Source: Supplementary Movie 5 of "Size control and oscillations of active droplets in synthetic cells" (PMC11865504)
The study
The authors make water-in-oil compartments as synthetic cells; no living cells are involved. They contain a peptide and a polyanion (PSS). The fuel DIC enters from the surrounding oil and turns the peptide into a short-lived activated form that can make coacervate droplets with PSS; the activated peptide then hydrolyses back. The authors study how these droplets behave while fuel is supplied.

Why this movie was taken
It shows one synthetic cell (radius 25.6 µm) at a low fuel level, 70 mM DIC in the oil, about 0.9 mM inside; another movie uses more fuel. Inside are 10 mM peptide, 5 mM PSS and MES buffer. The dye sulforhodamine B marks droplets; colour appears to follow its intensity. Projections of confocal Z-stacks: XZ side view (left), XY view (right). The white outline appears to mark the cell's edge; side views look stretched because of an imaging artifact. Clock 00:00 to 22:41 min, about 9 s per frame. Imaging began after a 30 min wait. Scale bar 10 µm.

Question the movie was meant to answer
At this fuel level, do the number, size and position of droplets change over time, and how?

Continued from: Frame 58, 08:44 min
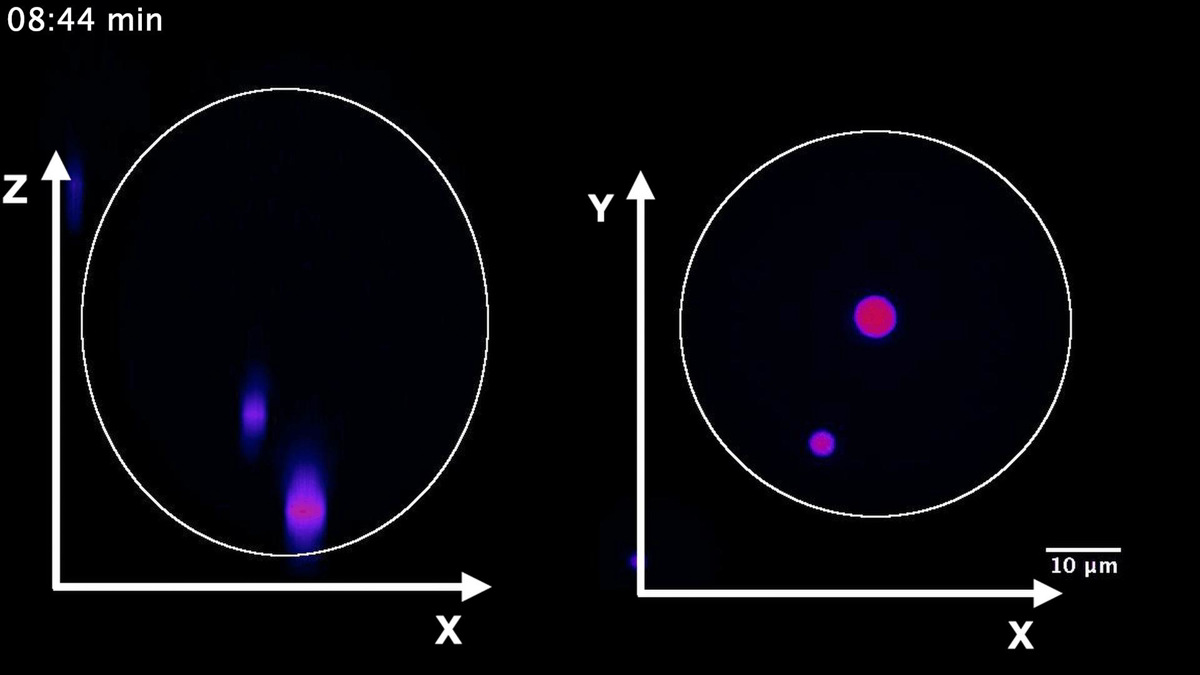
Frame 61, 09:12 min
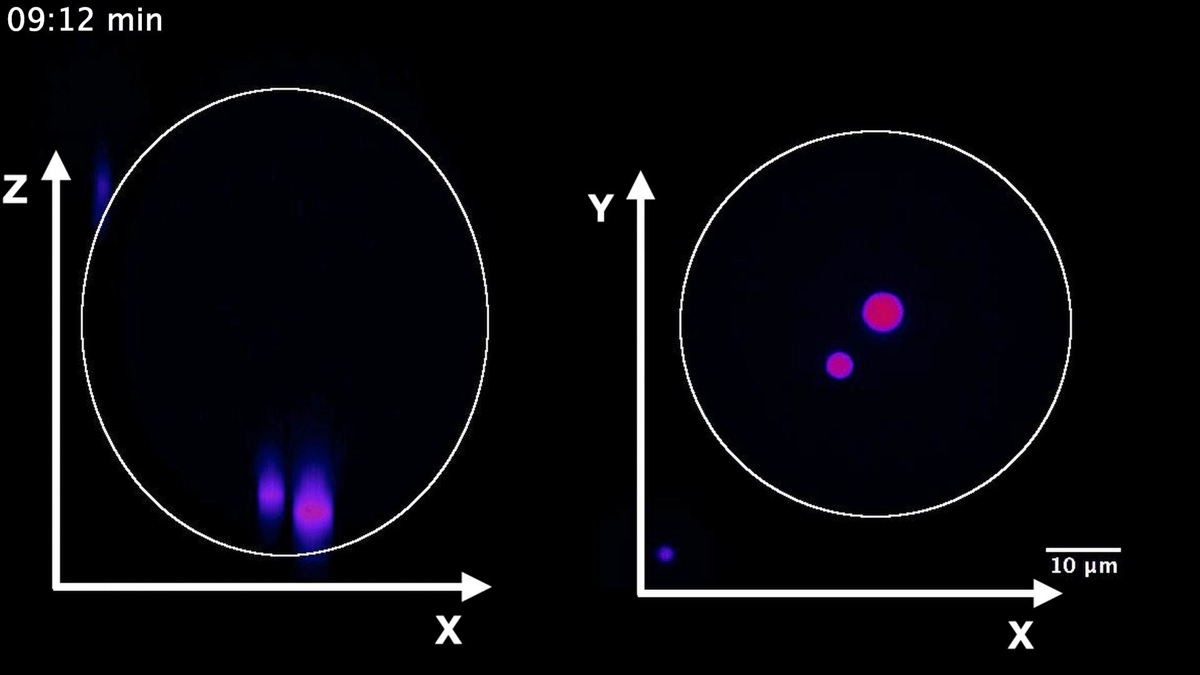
The third newborn coacervate is carried inward and down to just above the floor, ready for another possible fusion. Its inward steps, about 5 µm per 9 s until 09:02, are roughly twice what Brownian motion would typically give a droplet this size. They occur while its surface is still some 4 µm from the wall, if the outline's vertical scale holds. It follows the wall's curve rather than visibly sliding on it, so flow along the wall fits better than gravity on a slope.

Its fall, 0.4–0.5 µm/s, nearly stops by 09:12, with its center still about 2 µm above the old droplet's. Wall drag may explain part of this, but solution rising near the cell's axis could also hold it up.

The newborn remains close to 3.5 µm across, so growth has slowed again. The old droplet shifts about 2 µm away in the last step, arguing against mutual attraction. Their centers close from 18 to 9 µm, leaving nearly 5 µm of solution between surfaces; the XZ overlap was only projection.

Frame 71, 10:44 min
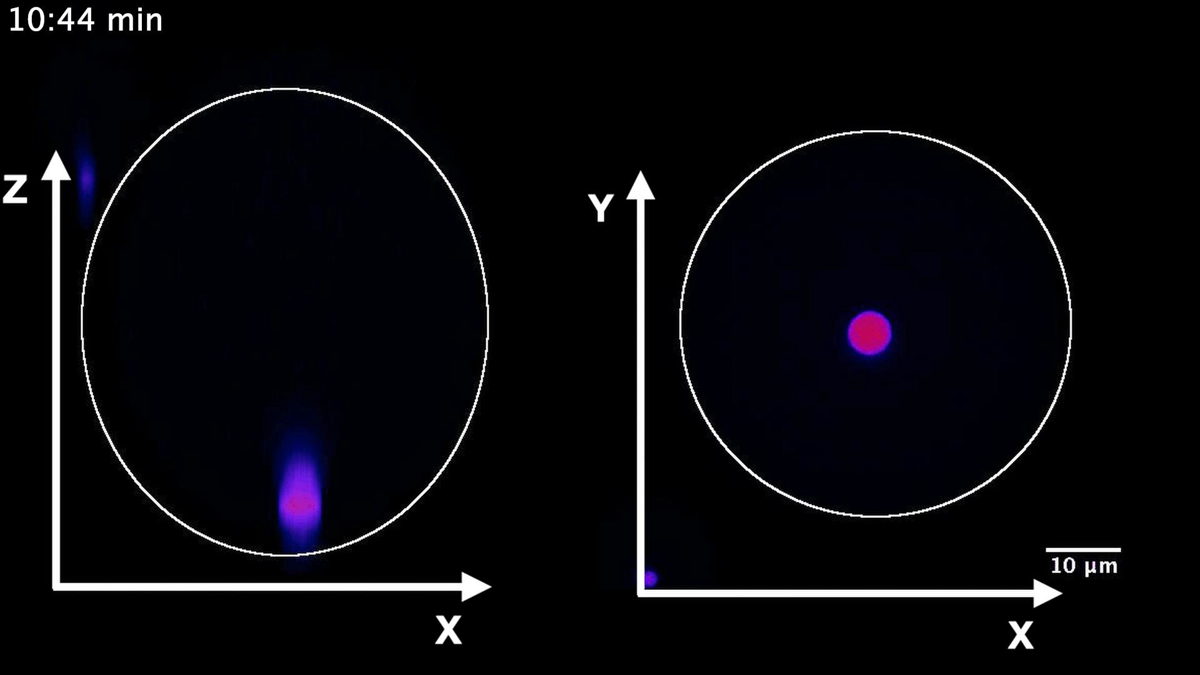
The third newborn coacervate joins the settled droplet, completing a third round of birth, descent and fusion. By 09:30 their centers are about 4.5 µm apart in XY, essentially at contact, and by 09:39 one round droplet remains. Fusion thus follows within about 9 s of that frame, probably because the thin film of solution between them drained quickly, letting surface tension merge the two liquids.

The fused droplet measures about 5.9 µm across, as expected from adding volumes of 5.4 and 3.6 µm droplets. That is the size the settled droplet had before this newborn formed: it lost about a quarter of its volume while the newborn was present, and fusion gave the material back. Since fusion it has been alone and has stayed near 5.9 µm for over a minute. So the loss is not a steady leak; hydrolyzed peptide probably leaves throughout, and the droplet falls short only when a second droplet takes part of the reactivated peptide.

It has wandered only a micron or two near the axis. No fourth newborn is visible by 10:44, nearly 3 min after the third birth, still within the earlier range.

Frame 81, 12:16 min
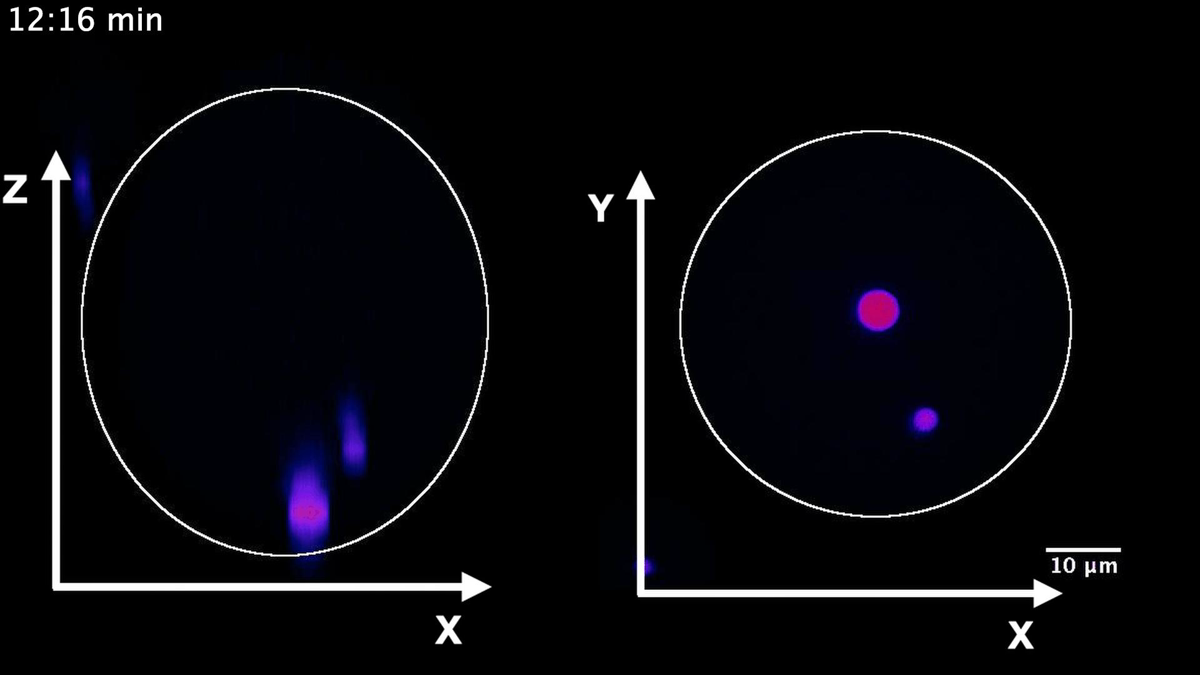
The synthetic cell starts a fourth round of condensation, releasing a new coacervate at about 11:20. It is first seen as a speck about 1 µm across, practically against the upper wall. That site fits activated peptide crossing its threshold where DIC enters, far from the old droplet. The wait since the third birth is again about 3½ min.

The newborn widens to about 3.1 µm and falls at about 0.6–0.9 µm/s, reaching about a fifth of the cell's height by 12:16. Its path is steeper than those of the previous two: it moves about 2 µm outward by 11:39, shifts some 3–4 µm inward by 11:57, and then sinks almost straight. Any circulating flow must therefore vary or be weak here.

The old droplet changes little while alone, from about 5.9 µm after the last fusion to 5.8 µm when the newborn appears. It then narrows to about 5.6 µm by 12:16 as the newborn grows, which fits competition for activated peptide better than a slow, constant erosion. It also moves about 3 µm away from the newborn, leaving their centers nearly 16 µm apart in XY.

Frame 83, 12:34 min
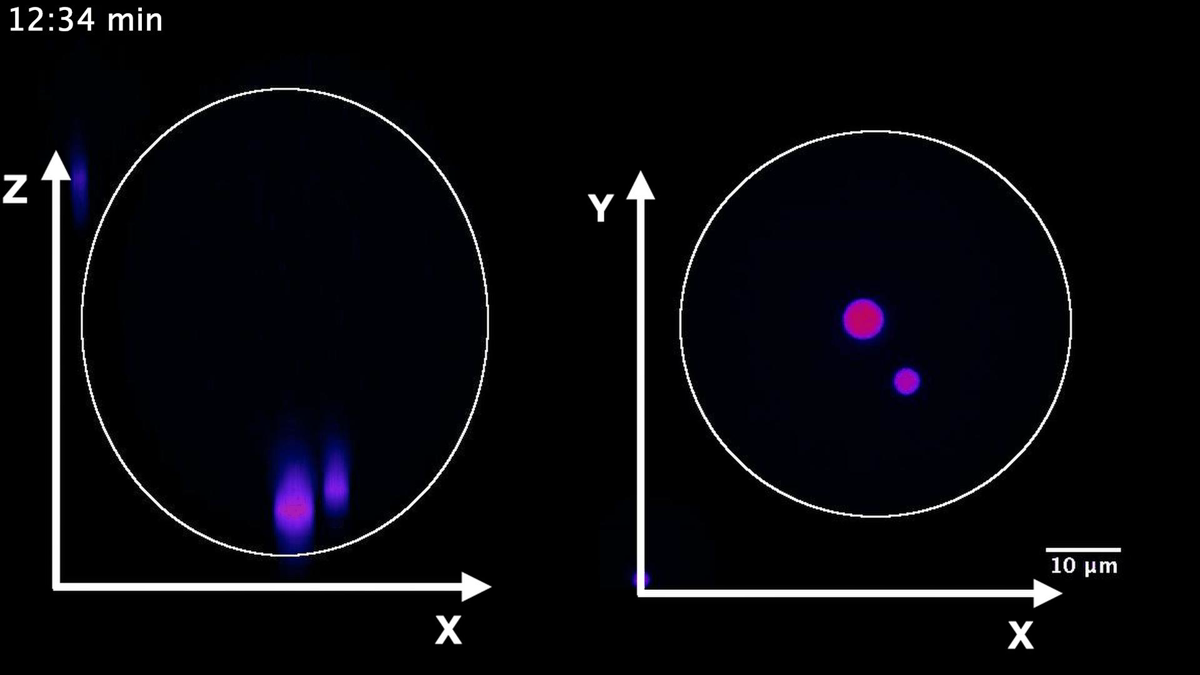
The fourth newborn coacervate changes from falling to moving inward, so it too is being delivered to the settled droplet. After sinking at 0.6–0.9 µm/s, it drops only about 0.6 µm by 12:25, then some 3.7 µm by 12:34, ending about 2–3 µm above the old droplet's level. Over the same 18 s it moves nearly 6 µm toward the cell's axis, while probably still a few µm clear of the wall. All four newborns have now turned inward low in the cell. Solution flowing inward and locally upward there would explain both the slowed fall and the sideways motion, although motion during each Z-stack makes single-frame speeds uncertain.

The old droplet moves about 2 µm, mostly sideways to the newborn's approach, so mutual attraction again finds little support. The newborn widens slightly to about 3.4 µm, the size at which earlier growth stalled, while the old one narrows further, from about 5.6 to 5.4 µm, as in each earlier round. Their centers close from 16 to 10 µm in XY, but more than 5 µm of solution still separates them.

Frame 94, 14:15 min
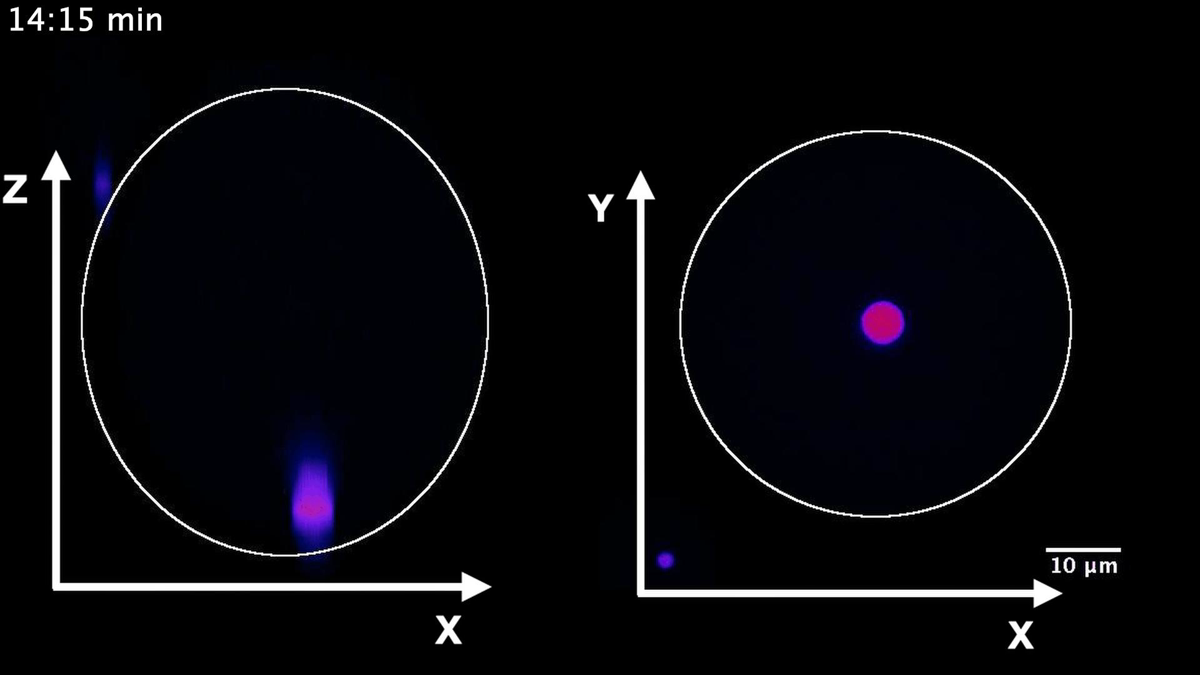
The fourth newborn coacervate fuses with the settled droplet, completing a fourth round and again leaving one condensate. Being close is not enough: their centers close from about 10 to 5 µm by 12:52, leaving less than 1 µm between surfaces in XY, then widen to more than 6 µm by 13:11. Such back-and-forth fits Brownian motion or fluctuating flow better than a strong short-range attraction.

At 13:29 the newborn forms a lobe on the old droplet, probably fusion caught midway, although a small droplet overlying a large one could project similarly. By 13:38 the condensate is round, so if this is fusion, surface tension reshapes this liquid within about 9 s.

The product measures about 5.8 µm, as expected from adding volumes of 5.3 and 3.6 µm droplets, so added material again offsets the earlier loss. It then holds that size while alone and wanders about 1–2 µm across the axis. No fifth newborn is visible nearly 3 min after the fourth birth; the droplet overlapping the outline in XZ lies outside it in XY.

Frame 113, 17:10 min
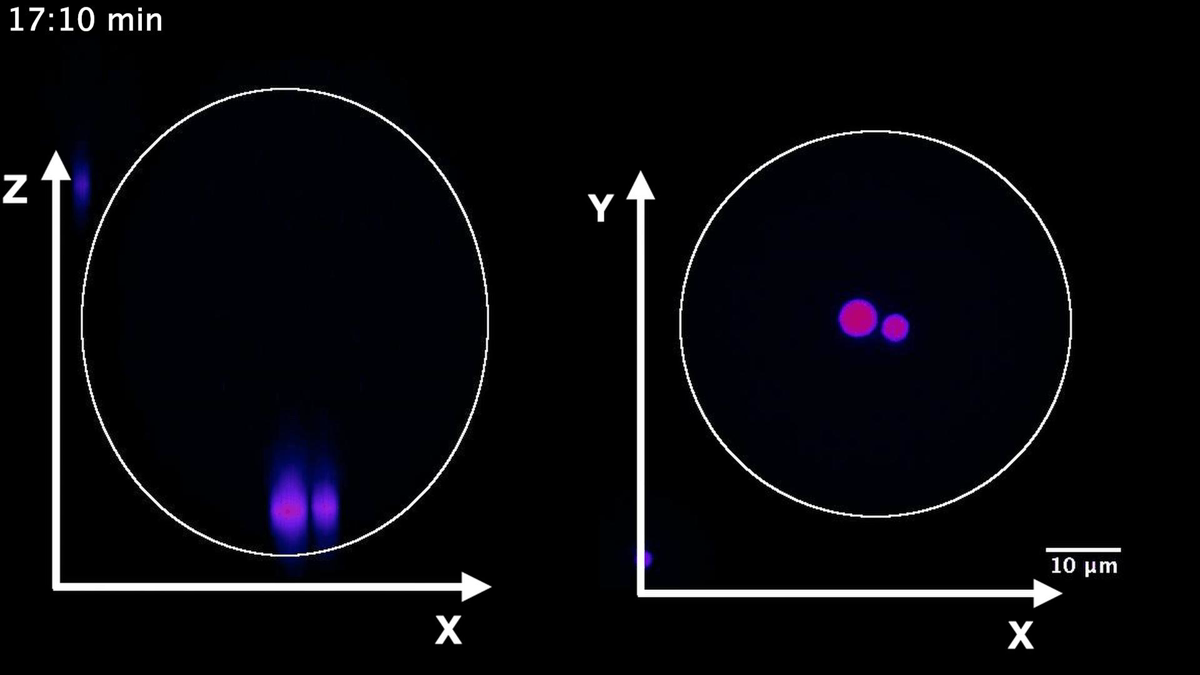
The cell makes a fifth coacervate about 3 min after the fourth: a very faint speck at 14:24 and a clear droplet by 14:33. It is already only some 6 µm above the midplane when first seen, and just above it, about 1.5 µm across, by 14:33, so it probably nucleated lower than the earlier ones rather than falling from the roof. That shows the supersaturated region is not confined to the roof. It sinks at about 0.5 µm/s, turns inward, and reaches the floor beside the old droplet, growing to about 3.6 µm.

From 16:15 to 17:10 their centers jostle between about 4.5 and 6 µm apart, near contact at the closest, and they do not fuse. A slowly draining film could delay merging, while the curved floor or a weak attraction, less firmly excluded now, could keep them paired.

The old droplet narrows from about 5.8 to 5.1 µm, losing somewhat more than the volume the newborn holds. This is the largest loss so far and goes with the longest time as a pair. Condensed material therefore seems to shift between droplets, probably through hydrolysis and reactivation, with little change in total.

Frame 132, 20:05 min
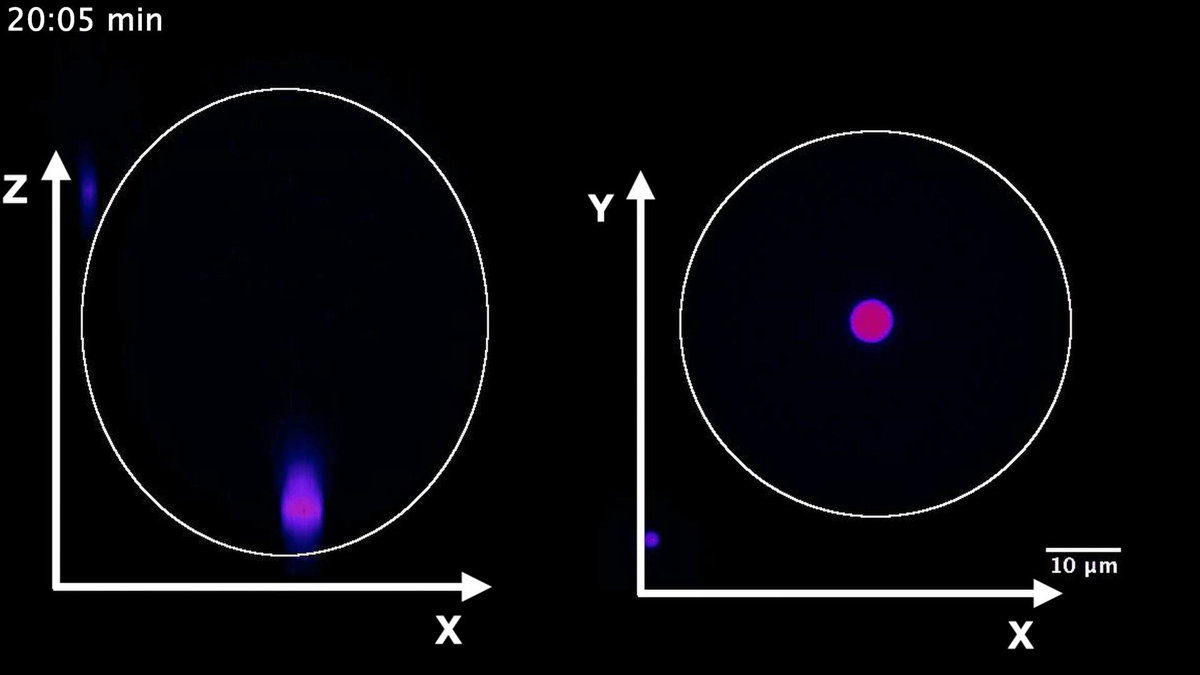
The cell completes its fifth round of condensation, then runs a sixth in under two minutes. The paired coacervates drift slightly apart by 17:38 but form one droplet by 17:47, about 5.7 µm across, as expected if 5.1 and 3.6 µm droplets fuse. The fifth newborn thus waited about 90 s beside the old droplet, whereas the sixth is near contact at 19:37 and fused by 19:56, suggesting that encounter and film drainage depend on chance.

The sixth newborn is first visible in the upper part at 18:42. It grows from about 2 to 3.3 µm while sinking at roughly 0.65–0.75 µm/s, staying within some 9 µm of the cell's axis, so it does not follow the wall as others did. The old droplet holds 5.7 µm while alone, then narrows to about 5.4 µm as this newborn grows, and returns to 5.8 µm on fusion.

This birth comes over 4 min after the fifth, the longest interval so far, and follows the longest pairing. Every birth so far followed the previous fusion: two separate droplets probably absorb activated peptide faster than one merged droplet, delaying renewed supersaturation.

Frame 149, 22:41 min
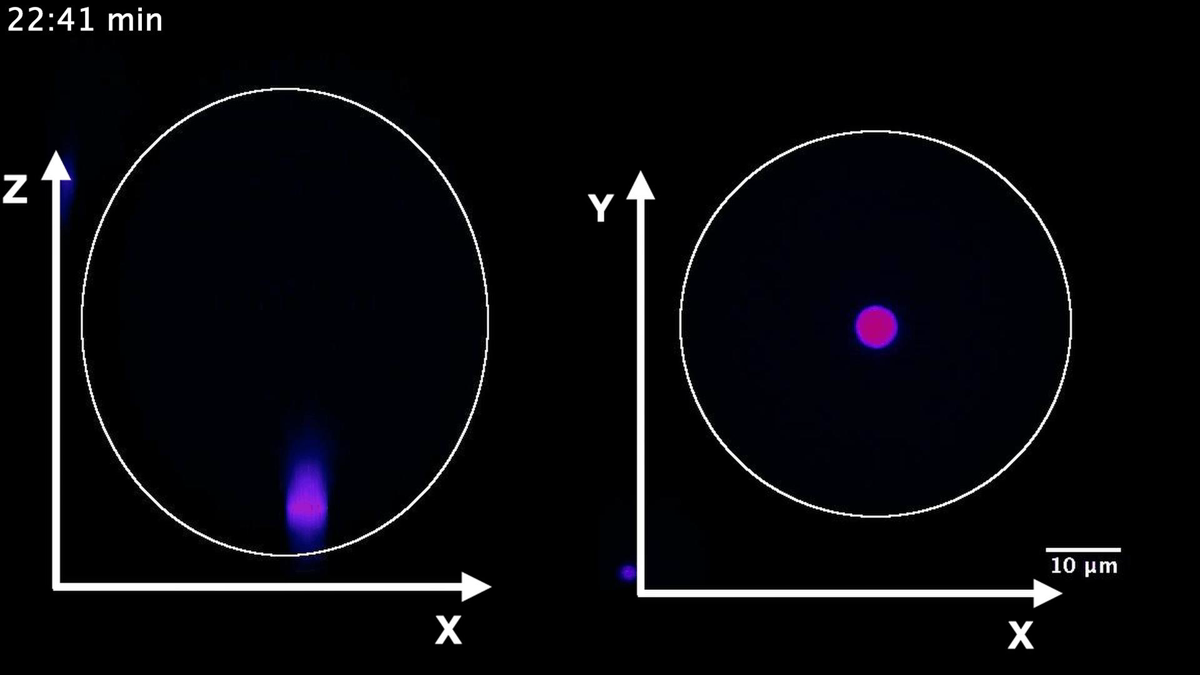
The synthetic cell spends this last stretch holding one settled coacervate, with no seventh newborn. A newborn takes about a minute to sink, so it should have been seen. This is the longest wait after a fusion, about 2¾ min against about ¾ to 1¾ min before, so merging into one droplet does not by itself restore supersaturation soon. Chance nucleation could explain the delay, as could a slow drop in fuel, but one long wait cannot separate them.

The lone droplet wanders 1–2 µm near the axis and narrows little, from about 5.8 to 5.7 µm over nearly 3 min. By contrast, it lost about a sixth to a third of its volume within one to three minutes in each of the six rounds with a newborn. A growing newborn therefore probably competes for activated peptide, while a lone droplet stays close to a balance between supply and hydrolysis.

At this fuel level, then, droplet number alternates between one and two as newborns sink and fuse. The main droplet stays at the bottom and its size cycles too, shrinking from about 5.7–5.9 to 5.1–5.4 µm beside each newborn and recovering on fusion.

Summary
This synthetic cell turns over its condensate while keeping roughly the same amount of it. DIC entering from the oil activates peptide, which condenses with PSS, and hydrolysis undoes the activation; in a closely related peptide, activation raises the charge from +1 to +3 [PMC9400878]. At 00:00 the cell already holds one coacervate, about 6 µm wide, settled near the floor. New coacervates then appear one at a time, about 2¾–4¼ min apart: at 01:32, 04:17, 07:49, 11:20, 14:24 and 18:42. Most are first seen in the upper part; the fifth appears closer to mid-height. Each grows to about 3.3–3.6 µm, sinks within about a minute, and merges with the settled droplet, by 03:31, 06:26, 09:39, 13:38, 17:47 and 19:56. In every round the settled droplet loses about a sixth to a third of its volume while the newborn is present, and the merger restores it to about 5.7–5.9 µm. When alone it hardly changes after the first merger. After 19:56 no newborn appears, and one droplet remains at 22:41.

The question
The movie answers this clearly for this one cell, and it leaves the causes open. Number, size and position all change in step. Droplet number alternates between one and two: one at 00:00 and 22:41, two at 04:45, 08:44 and 12:34. The main droplet stays near the floor and close to the axis, wandering a few µm, while its width cycles between about 5.7–5.9 µm when alone and 5.1–5.4 µm just before each fusion. Newborns grow from a speck to about 3.5 µm while moving from the upper part (04:45), through the lower half (08:44), to beside the main droplet (12:34), where they fuse. The movie cannot show whether the cycle continues, since the last 2¾ min bring no birth, or whether other cells behave alike. A companion movie with more fuel shows many droplets at once, again gathered at the bottom with small ones above.

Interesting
1. Newborns arise far from the settled droplet, and only one is visible inside the cell at a time. The settled droplet may deplete activated peptide nearby, leaving supersaturation above. I am moderately confident; the fifth birth near mid-height shows the site is not fixed, and density-driven flow carrying activated peptide upward is an alternative. Inverting the chamber, density-matching the phases, or modelling reaction and diffusion would test this.

2. Several newborns move outward, then turn inward while still clear of the wall. This suggests circulating flow, perhaps driven by interfacial tension gradients or by the droplets. Simulations also show that fuel and waste gradients can drive condensates toward the fuel source or toward the centre, depending on their interactions [PMC11223496]. My confidence is low to moderate, because no flow is visible and paths vary. Sinking itself fits gravity: related PSS coacervates settle and fuse at the bottom of microfluidic droplets [PMC9400878]. Inert tracer beads, with and without DIC, would reveal flow.

3. The settled droplet shrinks whenever a newborn grows, in all six rounds, and hardly at all between fusion and the next birth. I am confident of this timing and moderately confident of the cause: both droplets share one supply of activated peptide, while hydrolysis removes more from the larger one; related droplets decay in proportion to their volume [PMC9400878]. In the paper's gel movie, where droplets cannot meet, large droplets likewise shrink toward a narrow size range. So without fusion the two droplets here might drift toward equal size. Volume tracking in cells where gel blocks fusion, with varied DIC, would test it.

